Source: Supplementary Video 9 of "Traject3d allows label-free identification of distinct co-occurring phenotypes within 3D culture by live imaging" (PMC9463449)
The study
The authors grow PC3 human prostate cancer cells and PC3-derived sublines from single cells into spheroids on a thin extracellular matrix coat, and film them by phase contrast every hour for days (IncuCyte, 10x objective). Software outlines and tracks each object, assigns it a lettered state from size, shape and movement, and groups tracked spheroids with similar state sequences into numbered trajectories.

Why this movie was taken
It is one of 23 animations, one per trajectory; this is Trajectory 9. There are no fluorescent markers. Panels, left to right: state letters, height showing the proportion of the group in each state, in 12 h intervals; state outlines on a PCA plot, with grey lines and circles for transitions between and staying in states (darker is more frequent); phase image of a computationally chosen representative spheroid, outline coloured by its current state; its Area (red), Displacement (green) and DistanceTraveled (blue) against frame number. Colours match states across panels. Printed clock 1 to 96 hrs. The spheroid's subline and the image scale are not given.

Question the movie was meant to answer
How do state, shape, size and movement behave over four days in this group?

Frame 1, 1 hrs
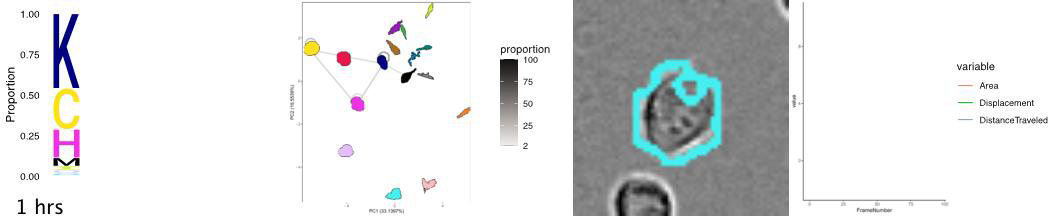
PC3 cells, a line derived from a prostate cancer bone metastasis, are known to lack PTEN and functional p53, so they survive and divide readily. Here each founder cell sits on a thin matrix coat, where its shape depends on a balance. Integrin adhesion and actin protrusion spread it and pull it along, while cortical tension and cadherin contacts between daughter cells favour a compact, rounded spheroid. Proliferation then enlarges whatever form wins. The experiment asks how that balance plays out over four days in spheroids sharing one sequence of states.

At 1 h the representative object is probably still a single cell, though a few tightly joined cells cannot be excluded. It appears partly spread: its body is broad, angular and low in contrast, with two dark internal spots that are probably nucleoli, whereas the neighbour below is rounder, thicker and ringed by a bright halo. The notch in its outline may be a thin, poorly detected edge rather than a real indentation.

The group is already mixed, with K near half, then C and H. The representative's irregular-shaped state lies far from these on the PCA plot and is rare here, so it starts as an atypical member. Its growth and movement traces are still empty.

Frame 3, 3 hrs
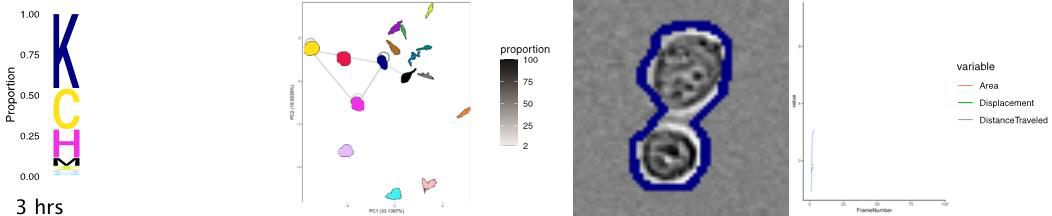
Two neighbouring cells are now being counted as one object, so the jump in size and shape is neither growth nor division. The lower cell was already present at 1 h, and from 2 to 3 h the two cell centres come only about 5% closer. At 2 h the upper cell was still outlined alone, and its edge was complete and more rounded, which supports reading the earlier notch as a detection gap. By 3 h one outline spans both cells and the pale gap between them, and this two-lobed object is classed as K, the group's commonest state.

A faint strand near the lower cell at 2 h may be a thin protrusion probing the gap, but stable cadherin contact cannot be seen. The upper cell stays broad, while the lower one remains compact, probably less spread. The outlined area grows about 1.7-fold at this step, yet the Area trace shows no jump, so the traces are probably not this pair's own values. The DistanceTraveled trace climbs, but a peak at this hour also appears in other trajectories of the study, so it says little about these two cells. The letter stack still shows the first 12 h bin.

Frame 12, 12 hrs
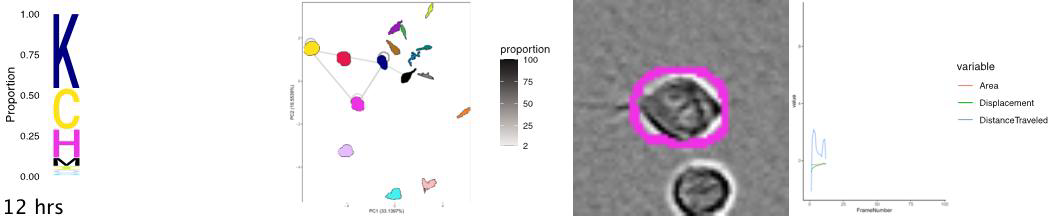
The two cells drift closer and then part again through these hours, while the upper one goes from rounding up to polarising. Their centres come about 17% closer by 8 h, when the pale gap is narrowest, but by 12 h they are back near their 3 h spacing. They therefore probably never formed a stable cadherin junction. The switch from K to H at 12 h reflects the outline dropping the lower cell, not a spheroid shrinking or compacting. The DistanceTraveled spike near 10 to 11 h comes before that drop and also appears in other trajectories, so it more likely reflects a shift of the whole field or culture than this pair. Its fall after 3 h shows this trace is not cumulative.

The upper cell is rounder and darker-edged at 5 to 9 h, then becomes angular by 11 h and pointed at both ends by 12 h. A thin process, faint from about 9 to 11 h, extends from one tip beyond the outline. It may be an actin-rich protrusion gripping matrix, though a retraction fibre is possible. The lower cell stays round. Neither divides, so growth has not begun here.

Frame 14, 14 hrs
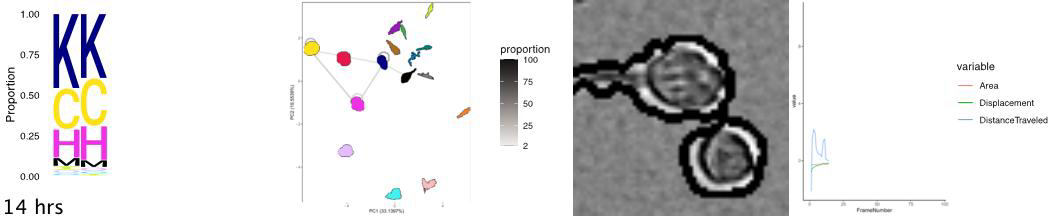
The upper cell is putting more of itself into one process, which favours the earlier protrusion reading. The process is a fine thread at 12 h, thicker by 13 h, and by 14 h it has a broad, conical base and reaches the edge of the view, about a cell diameter away or more. A retraction fibre would be expected to thin and snap. Actin assembly probably drives the extension, with microtubules filling the shaft and integrins anchoring it.

Meanwhile the opposite tip becomes blunt, so the cell goes from two-pointed to one-sided. Its body also shifts slightly toward the process relative to the round lower cell, as traction would produce, although the re-centred view cannot show which cell moved.

The switch from H to M, a minority state here, combines this real extension with the outline joining both cells again at a narrow neck. Their spacing barely changes, so this is not evidence of adhesion. In the newly added 12 h bin, K is somewhat less common and H slightly more.

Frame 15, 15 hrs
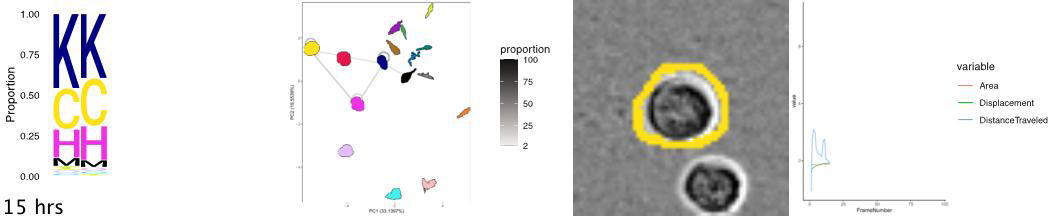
The upper cell has pulled in its process within an hour and rounded up. At 14 h it was a broad body with a conical process; now it is a compact disc with a dark rim, a bright halo and no visible process. Loss of matrix grip followed by actomyosin contraction, probably driven by Rho/ROCK, would explain such fast retraction, so the anchorage proposed earlier was short-lived at best. Rounding before mitosis could look the same, but no metaphase plate or daughters are visible. The lower cell's darker interior suggests that a focus change adds some of the contrast, though focus alone would not erase so thick a process.

The spacing between the cells barely changes, so the upper cell rounded largely in place and the probing gave little net migration. The switch from M to C, a common state in this group, combines this rounding with the outline dropping the lower cell.

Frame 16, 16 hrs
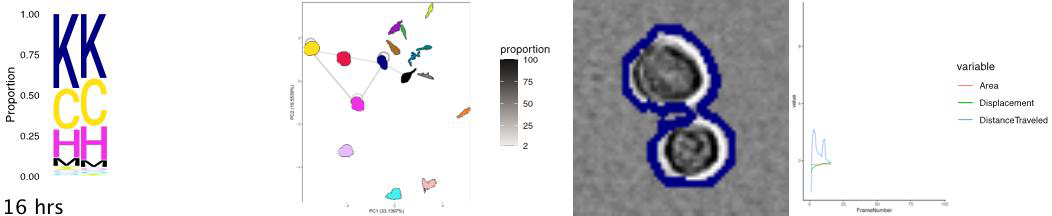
The upper cell stays rounded after losing its process, but it is already loosening slightly. Its body is a little broader than at 15 h, its interior is paler, and a double contour forms a thin crescent along the side away from the lower cell. That crescent is probably cortex relaxing into a low bleb or a new thin lamella, the first step of re-spreading once contractility falls, though a small focus change could contribute. Mitotic rounding now looks less likely, because neither a metaphase plate nor a cleavage furrow is visible.

The lower cell remains compact and round. The spacing between the two cells barely changes, and their dark edges are still separated by bright halos, so no junction is evident. The return from C to K therefore comes mainly from the outline bridging the halos at a narrow neck. For this pair, the K–C–H–M switching has so far largely reported whether one or two cells were counted.

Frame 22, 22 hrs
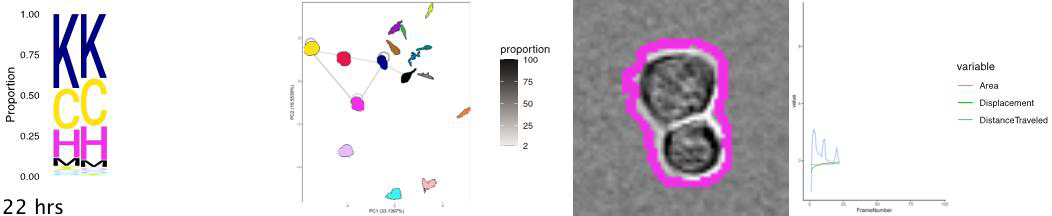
The two cells have come together into a doublet, the first lasting approach in this movie. The upper cell's crescent is gone by 17 h, so that bulge was transient. From 16 to 22 h the cell centres come about a fifth closer; the gap between the bodies shrinks over 17 to 19 h, and by 20 h the upper cell is wedge-shaped and flattened against its neighbour. This facet lasts through 22 h, while the upper cell's outer sides become less pointed.

The upper cell bends around the lower one, which stays round, so the lower cell's cortex is probably stiffer or more contractile. Cadherin binding with local loss of cortical tension would lengthen such a contact, but the thin bright line between them may be only phase halo, so a junction is not proven. In other work, PC3 cells carry N-cadherin but lack α-catenin, and restoring it makes contacts tighter (PMC3554680), so any contact here may be loose.

Neither cell divides. Unlike earlier, the K-to-H switch occurs with both cells still counted, so it mainly reflects the pair becoming more compact. The brief DistanceTraveled rise near 20 h occurs in other trajectories too, so it is not evidence of this approach.

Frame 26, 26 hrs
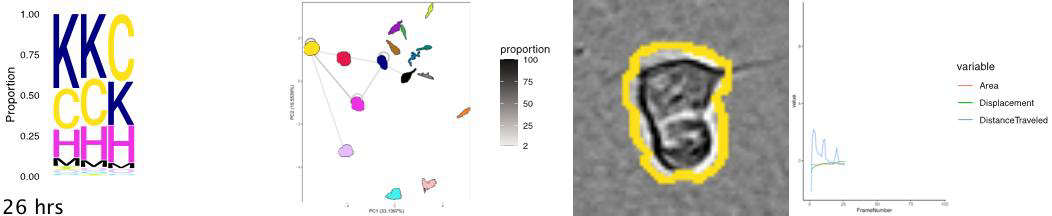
The doublet is now compacting into one body while its upper cell starts probing the matrix again. At 23 h the upper cell tapers toward its neighbour; by 24 h the notch on one flank has closed, and one dark edge runs along both cells through 26 h. The upper cell has probably drawn a thin sheet or tongue down that side, although two cortices pulled flush would look the same. A notch and a bright boundary persist elsewhere, so these are still two cells. The lower cell's contact face flattens, so it no longer resists deformation as it did at 22 h.

At the upper cell's outer corner, a thread faint at 24 to 25 h becomes a clear pointed process by 26 h, probably actin-driven and on the side opposite the retracted one. Area stays nearly flat and neither cell divides, so compaction, not growth, explains the C calls; H at 25 h suggests a borderline shape. C now also leads the group's new 24 h bin, overtaking K.

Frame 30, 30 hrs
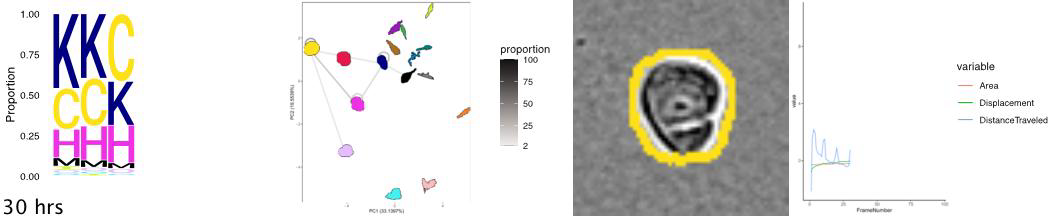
The doublet lets go of its newest matrix contact and rounds into a compact two-cell body. The upper cell's pointed process is gone by 27 h, its second retraction within an hour, so anchorage again proved brief. The pair is then a smooth capsule, and by 30 h it is shorter and nearly round. Actomyosin tension around the outer surface, together with whatever adhesion holds the cells, would minimise exposed surface this way.

The cells have not fused: their boundary blurs at 28 h but is a sharp bright line again by 30 h, with a notch at one end. At 27 h this line nearly reaches the flank, so the sheet I proposed there was either transient or only two flush cortices. By 30 h the lower cell shows as a small cap beneath a broad upper cell with a dark, probably nucleolar spot. The upper cell probably overlaps it, though tilting of the pair is possible; engulfment is not shown. The outlined area falls by nearly a fifth from 26 to 30 h, as rounding and overlap would predict.

C persists without division. The late DistanceTraveled rise is shared by other trajectories at this hour, so it cannot be credited to this rounding.

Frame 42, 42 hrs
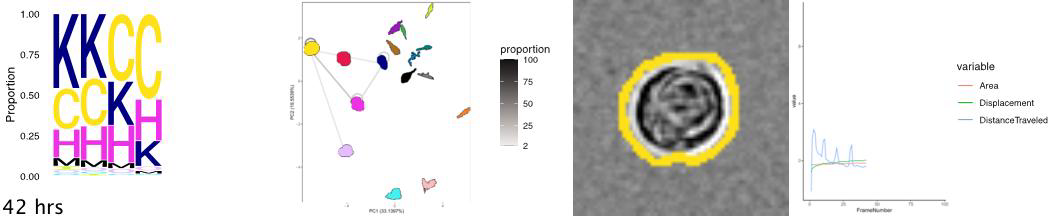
The doublet finishes rounding up and then holds as a compact, nearly spherical cluster. At 32 h a bright cleft still sets the lower cell apart as a thin cap, but by 34 h the cleft is gone and one smooth dark rim encloses everything. The cap probably slid beneath or tucked against its partner under cortical tension, though rotation of the pair could also bring the cells into line with the view.

A pale line inside one flank through 36 h hints that one cell partly wraps the other. Curved bright boundaries inside the body at 42 h, with a small notch at the rim, suggest that distinct cells persist, stacked or nested, so neither fusion nor engulfment is established. The shifting interior could hide a division, but none is visible, and both the outlined area and the Area trace stay nearly flat.

No new process appears, so the cluster seems to have stopped probing the matrix. The DistanceTraveled spike near 31 h and its fall are shared with other trajectories, and the view follows the cluster, so its own travel cannot be read here. In the group's 36 h bin C exceeds half and H overtakes the shrinking K, the same trend toward compact form.

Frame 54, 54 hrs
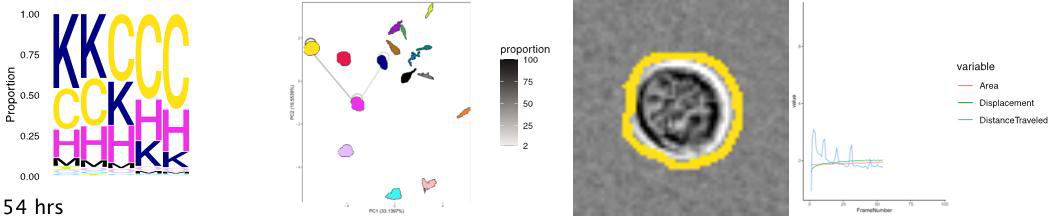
The cluster stays compact, but its cells keep rearranging and briefly part before sealing again. Through 48 h one smooth dark rim encloses nested curved boundaries whose pattern keeps changing, with a short bright arc at 45 h. By 49 h a broad bright arc opens across the interior, and by 52 h a seam reaches the surface as a sharp notch, leaving a cap-like cell draped over a rounder neighbour. The internal boundary is still visible at 53 h, and by 54 h the rim is smooth again. This supports persistent, separate cells and weakens fusion further; the contact is probably loose enough to slide or peel, with cortical tension pulling the cluster round again.

A cell rounding to divide could also have opened the cleft. The finer mottling at 54 h may reflect more, smaller cells, but no furrow or daughters can be resolved, and the outlined area stays close to its 42 h level, so net growth is not evident.

C holds even with the notch. In the group's 48 h bin C rises a little further while K shrinks, and fewer transition lines remain, so compact forms are becoming the stable outcome.

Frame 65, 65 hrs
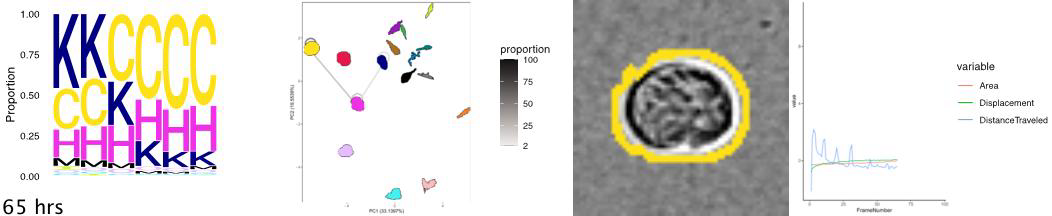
The cluster opens and reseals once more, then begins to enlarge. At 55 h a bright seam crosses the body and ends in a deep notch, setting a blunt, conical lobe apart from a rounder one; within an hour the rim is smooth again. This is the second such opening in about three hours, so the contact still peels and recloses quickly. At 56, 58 and 61 h a pale line sets off a thin crescent along one flank, as if a flattened cell were wrapped around a rounder core, although overlapping rims of stacked cells would look similar. A shallow dent appears on the opposite side at 59 h, a blunt lobe projects at 63 h, and by 65 h the body is a broader oval with a notch in its edge. Cortical tension probably reseals the contacts.

From 64 h the dark-rimmed body covers clearly more area, about a third more at 65 h than at 54 h, and the outlined area rises by about 14%. Growth or an unseen division could cause this, but so could stacked cells sliding side by side; no furrow or daughter pair is resolved.

No matrix-probing process appears and C persists. In the group's new 60 h bin C remains above half, close to its 48 h level, so the shift toward compact forms has levelled off.

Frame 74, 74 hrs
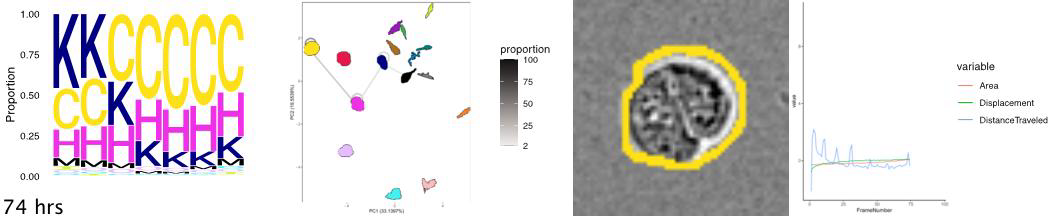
The cluster rounds up again without losing its new size, and then suddenly shows a long internal boundary, so separate cells persist at three days. The broad, notched oval of 65 h becomes nearly circular by 68 to 69 h, yet the body still covers at least a quarter more area than at 54 h. Sliding of stacked cells alone would probably have reversed on rounding, so growth is now the likelier cause, though some flattening cannot be excluded. A small notch opens at the surface by 71 h. At 73 h no clear seam crosses the body, yet by 74 h a straight bright line divides it into two similar lobes and ends in a deep notch.

Sliding or rotation of the cells, bringing their contact edge-on, probably explains this within an hour, as at 52 and 55 h. A division is possible, but no mitotic figure precedes it. One lobe also loses its thick dark rim and halo, perhaps because it is flattening onto the matrix, though focus could contribute.

C persists, and the Area trace rises only slightly. DistanceTraveled ticks up near 73 h, but other trajectories show the same tick, so it need not reflect this rearrangement. In the group's new 72 h bin, C slips to about half while K regains some share, so compactness is not irreversible.

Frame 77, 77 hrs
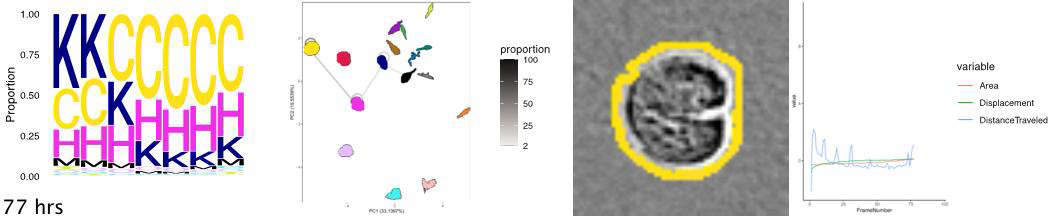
The two-lobed cluster appears to turn as a unit on the matrix while the cleft between its lobes opens further. From 74 to 77 h the notch moves steadily around the rim at about 18° per hour, roughly a seventh of a turn in all, and the seam swings with it. That shared motion favours rotation over one notch sealing and another opening, and supports rotation as the cause of the sudden seam at 74 h. Epithelial colonies rotate collectively in other systems (PMC9943890), so traction through weak, short-lived grips could drive the turning here, though a nudge from outside is possible.

By 77 h the notch is a wide slot, yet the lobes stay joined at its inner end. Two pale lines inside at 76 h could be overlapping edges or a third cell; no division is resolved. The dark rim lost by one lobe at 74 h is back by 75 h, so my flattening suggestion now looks unlikely.

The cluster's outlined area is about 15% larger at 77 h than at 73 h. The opening cleft may contribute, but this continues the earlier enlargement even though the Area trace barely rises. DistanceTraveled climbs, but it does so in other trajectories at this hour, so it does not show that this cluster's centre moved.

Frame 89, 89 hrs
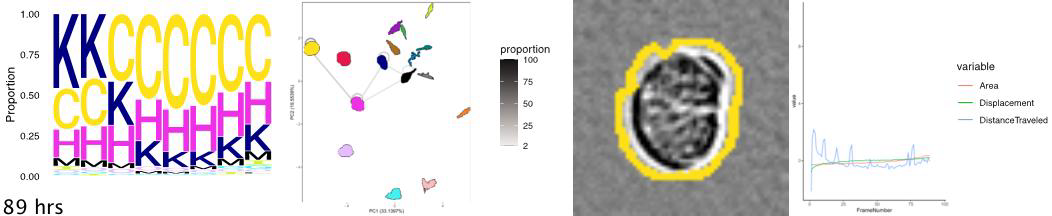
The cluster turns for about one more hour, then stops and draws its open cleft nearly shut, so its cells stay joined although their contact can be pulled apart. The notch moves a further 20° or so by 78 h, holds at 79 h, eases back by about 15° at 80 h and then keeps to one flank. The cleft is still a wide slot at 79 h, then narrows to a small notch by 83 h and remains one. Cortical tension around the surface, with whatever adhesion the cells have, probably closes it. The turning was therefore a brief episode.

At 84 to 85 h a second notch opens on the opposite flank, with a line running inward, as if the seam crosses the whole body; it seals by 87 h. The cluster then becomes a narrower oval. A thin crescent along one lobe's edge, beside the cleft, is suggested at 86 to 87 h and clear at 89 h, either a low bleb or a flattened, overlapping cell. No division is resolved. The outlined area is largest at 80 to 84 h, about 40% above its level in the compact cluster of 36 to 54 h, and dips slightly as the oval narrows, so growth is likely even without a visible division.

C persists here, but in the group's 84 h bin it drops below half, K and M regain share, and an H–M transition line appears, so some members are losing compactness.

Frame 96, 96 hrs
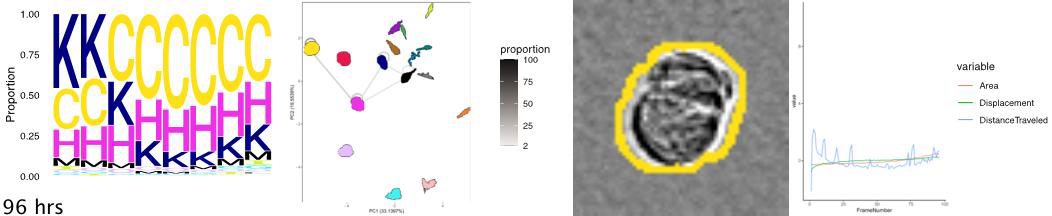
The cluster ends the movie as two joined lobes, its contact loosening again around the whole seam. The flank opposite the old cleft dents by 90 to 91 h, and by 93 h notches bite in from both sides. At 94 to 95 h a bright oblique seam crosses nearly the whole body, separating a smaller cap from a larger, rounder lobe; by 96 h it is partly blurred and the notches are shallower. Cells resisting separation under tension, with weak adhesion, would behave this way. The dark rim fades across most of the body at 95 h and returns, so that is probably focus, not flattening. The crescent seen at 89 h comes and goes but keeps returning to the cap's edge beside the cleft, at 90, 92, 94 and 96 h, which suits a small or flattened extra cell better than a single bleb.

The outlined area stays about 40% above that of the 36 to 46 h cluster until 94 h and is still about a quarter above it at 96 h. If the cluster kept a similar rounded shape, its volume had risen by roughly two-thirds or more, so growth, perhaps with a hidden division, is likely; flattening would lower that estimate. Late DistanceTraveled peaks largely recur in other trajectories and cannot be tied to this rearrangement. No new group bin appears; C leads, without a majority.

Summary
PC3 cells balance matrix adhesion and protrusion, which spread and move them, against cortical tension and cell–cell adhesion, which round and join them. In the representative, two neighbours drift closer by 8 h and part again. From about 9 to 14 h one extends a process toward the matrix, then loses it and rounds up by 15 h. The cells come together between 17 and 22 h. A second process, clear at 26 h, is gone by 27 h, and the doublet rounds into a near-sphere by about 34 h. Actomyosin tension probably drives both retraction and rounding, though nothing here labels it.

The cluster then stays compact to 96 h, but not static. Internal boundaries rearrange, clefts open and reseal near 49 to 54 h and at 55 h, the body appears to turn between 74 and 78 h, and seams reopen at 84 to 85 h and 93 to 95 h. It also enlarges: its outlined area is steady from 30 to about 56 h, steps up near 64 h and is about 40% larger by 80 to 94 h. No division is resolved. Joining and rounding explain the first half of the movie; growth probably explains the later gain, with flattening a possible contributor.

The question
The movie answers it partly. The group moves from mainly K, with C and H, to mainly C: C leads by the 24 h bin (30 h frame), exceeds half from 36 to 60 h (65 h frame), then slips to about half or below while H stays common and K partly recovers (96 h frame). The representative is called C from 26 h onward. Its early letters are unreliable because the outline alternated between one cell and two (1 to 16 h). The plotted traces do not behave like this object's own values: Area shows no jump when the outlined area nearly doubles at 3 h, so they are probably group-level. Area and Displacement rise slowly. The main DistanceTraveled spikes (about 3, 11, 20, 31 and 77 h) recur in the other trajectories checked (1, 8 and 10), so they probably reflect shifts of the whole field or culture rather than behaviour special to this group.

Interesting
1. The representative is founded by two neighbours meeting, not visibly by one cell dividing. Aggregation may therefore contribute to some spheroids in this group. I am fairly sure for this object, unsure how common it is. Mixing two fluorescent lines and counting two-colour spheroids would test it.

2. Seams reopen for days without the cells separating (52, 55, 74 to 79, 84 to 85, 94 h). PC3 cells lack α-catenin, and restoring it makes contacts tighter in other work (PMC3554680), so weak cadherin–catenin coupling could let contacts slide or peel under tension. I am fairly sure of the reopening, unsure of the cause. Membrane and N-cadherin labels, α-catenin re-expression and a myosin inhibitor would help. A nuclear marker would show whether hidden divisions accompany the later enlargement.

3. The cluster's notch travels about a fifth of a turn between 74 and 78 h, at a steady 20° or so per hour, then stops, suggesting rotation as a unit. Confidence is moderate, because new notches could mimic it and a plate disturbance near 73 to 77 h, hinted at by spikes shared across trajectories, could have nudged it. Labelled nuclei imaged every few minutes in 3D, with and without integrin blocking, would show whether it turns and whether matrix grip is required.

